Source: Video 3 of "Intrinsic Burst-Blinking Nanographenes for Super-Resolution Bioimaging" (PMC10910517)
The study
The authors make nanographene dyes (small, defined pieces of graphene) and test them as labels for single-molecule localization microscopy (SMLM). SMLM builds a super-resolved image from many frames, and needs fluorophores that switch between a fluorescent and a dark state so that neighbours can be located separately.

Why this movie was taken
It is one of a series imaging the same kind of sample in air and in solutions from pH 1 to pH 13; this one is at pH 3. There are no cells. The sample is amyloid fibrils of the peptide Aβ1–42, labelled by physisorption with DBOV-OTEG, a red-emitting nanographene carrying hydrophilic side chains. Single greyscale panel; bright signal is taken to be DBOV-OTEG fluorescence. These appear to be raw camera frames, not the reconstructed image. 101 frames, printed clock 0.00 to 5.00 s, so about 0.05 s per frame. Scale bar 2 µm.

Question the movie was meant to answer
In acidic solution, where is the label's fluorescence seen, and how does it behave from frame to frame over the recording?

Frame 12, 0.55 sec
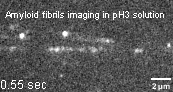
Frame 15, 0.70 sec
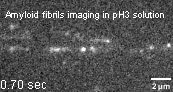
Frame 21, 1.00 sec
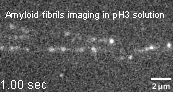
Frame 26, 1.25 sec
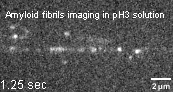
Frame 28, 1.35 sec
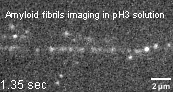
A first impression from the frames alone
The tilted segment may be one arm of a fork or crossing, not a simple bend of the main fibril. Seen: sites beyond the junction fall on two levels. One set climbs (sites at 0.85-1.10 s, a site at 1.35 s and the far-end emitter). A second set stays roughly on the main fibril's straight extension: far-end spots at 1.60 and 1.85 s, two side-by-side spots at 2.10 s, and the burst at 3.25 s. At 2.10 s both levels emit together near the field edge, roughly 0.3-0.4 µm apart by eye, and at 1.70 s the far-end signal is elongated across the axis. The notes read this region as one bent or end-to-end fibril. Inference: a split bundle, a branch, or two crossing fibrils. The upper fibril, extended in a straight line, would also reach this area, so one arm might belong to it. A fork would matter because lateral bundling and secondary nucleation are established features of Aβ42 assembly.

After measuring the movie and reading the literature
Two light levels near edge, fork not shown
At the right edge of the pH 3 movie the glowing label sits on two levels about 0.4 micrometres apart, but the signal leading there follows one bent line, so a forked amyloid fibril is possible and untested.

The question is whether an amyloid fibril at the right of this one pH 3 field forks or only bends. The tests that would decide it, namely the full 20,000-frame reconstruction of this field, a view past the right edge, ThT or AFM, cannot be run here. What follows concerns one junction, in 101 frames.

One test came out against the fork. The 'lower arm' is not the straight continuation of the main fibril; its sites lie about 0.2-0.3 µm above it. From x=142 to 165 the sites make one shallow arc, and the mean image has one ridge. Sites sorted by eye into upper and lower are mostly successive points on that arc; a one-frame burst and a two-frame site are the exceptions.

What holds is the far end. In the last ~0.7 µm the label sits on two levels 0.37-0.39 µm apart: 61 localizations, BIC 135 for two levels against 223 for one. The upper level is on in 55 of 101 frames, the lower in 11, both in 6; five background patches gave no hits. Six is what independent blinking predicts, so joint emission separates the levels but does not link them.

The cause is untested. I slightly favour a bent trace with an emitter or cluster adsorbed beside it (0.37), because the upper level is mainly one compact site. A control weakens this: between x=40 and 142 only one localization lies 2.5-6 px from the main fibril, and all 10 off-fibril clusters below it lie farther out. A second fibril is nearly as likely (0.35): the upper fibril's extension passes within 0.5 px of the site, yet about 4.5 µm of it is dark. A fork or splayed bundle keeps 0.23, helped by localizations strung along the upper level; noise or bias 0.05.

Two tracks in a field are common in this series: 4 of 5 other movies opened, with a clear convergence in 1 of 5, in air. The paper displays a converging pair in air (Fig. 2a-c), and Thioflavin T shows such a pair too (Fig. S20). The text read does not discuss the pH 3 field. Fibrils were dried on the glass twice, so overlap on deposition is plausible (inference). Aβ42 bundling is known, and AFM of the related Aβ1-40 showed no branching. Nothing here bears on growth or secondary nucleation. The finding is a small, unresolved detail of one field.

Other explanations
1. Second fibril crossing or alongside, perhaps the upper fibril continued (0.35).
For: that fibril's straight extension predicts y=43.5-45.1 at x=168 and the site is at 45.0; one localization (frame 89) at (146.5, 42.4) is 0.66 px from the line. Two tracks per field in 4 of 5 other movies.
Against: x=120-164 (about 4.5 µm) shows no ridge on that line (75.2 against 73.8-76.1 beside it at x=120-142). The extrapolation is long and was chosen after seeing the site.

2. True fork, or bundle splaying at its end (0.23).
For: two levels at x>165, and off-axis localizations at this distance are otherwise rare. A convergence exists in air.
Against: 0 of 1 ridges expected for a second arm between the junction and x=165. The climbing sites at x=146-155 extrapolate about 3 px above the far-end site (arithmetic). Both levels on together matches chance (6 against 6.0), so simultaneity says nothing about a link.

3. Noise, drift or localization bias alone (0.05). Against: 0 of 202 hits in each of five background patches, no drift, two-emitter fits.

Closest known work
Nearest: PMC10910517 (source, opened, checks, figures): same dye and fibrils, with converging strands in air resolved by SMLM. Left as new: only a two-level end at pH 3 in one field, whose cause is untested.
PMC7732856 (opened at amyloid passages): localization imaging of amyloid where a fibrillar bundle unwinds; different dye, far more localizations.
PMC7109039 (opened): agitated Aβ42 fibrils form laterally associated bundles (TEM).
PMC5118468 (opened): Aβ1-40 fibrils bundle with time; AFM there showed 'no evidence of branching'.
PMC11299178 (not opened, abstract opening): self-blinking Thioflavin T.
PMC2951901 (not opened, abstract opening): AFM of fibril growth in another protein.

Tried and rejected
- One level at x>165: rejected.
- Lower arm on the straight extension of the main fibril: rejected.
- Simultaneity as evidence of a joined structure: rejected, 6 frames seen and 6.0 expected.
- 'Ordinary satellite at this distance': weakened, 0 clusters at 2.5-6 px for x=40-142.
- Two-peak test on 6-px mean-image windows: found two peaks in 4 of 31 windows in air, 22 of 30 at pH 5, 5 of 27 at pH 7, 0 of 24 at pH 1. In the pH 3 movie 0 of 28, but the windows stopped before the last 5 columns, so the far end was not tested there; in the hand-read profile it is a peak plus shoulder. The pH 13 result (25 of 28) is spoiled by the caption and noise and is not used.
- Visible continuation of the upper fibril: none found; an unlabelled stretch is not excluded.
- Matching to Fig. 2f pH 3: not possible by eye.

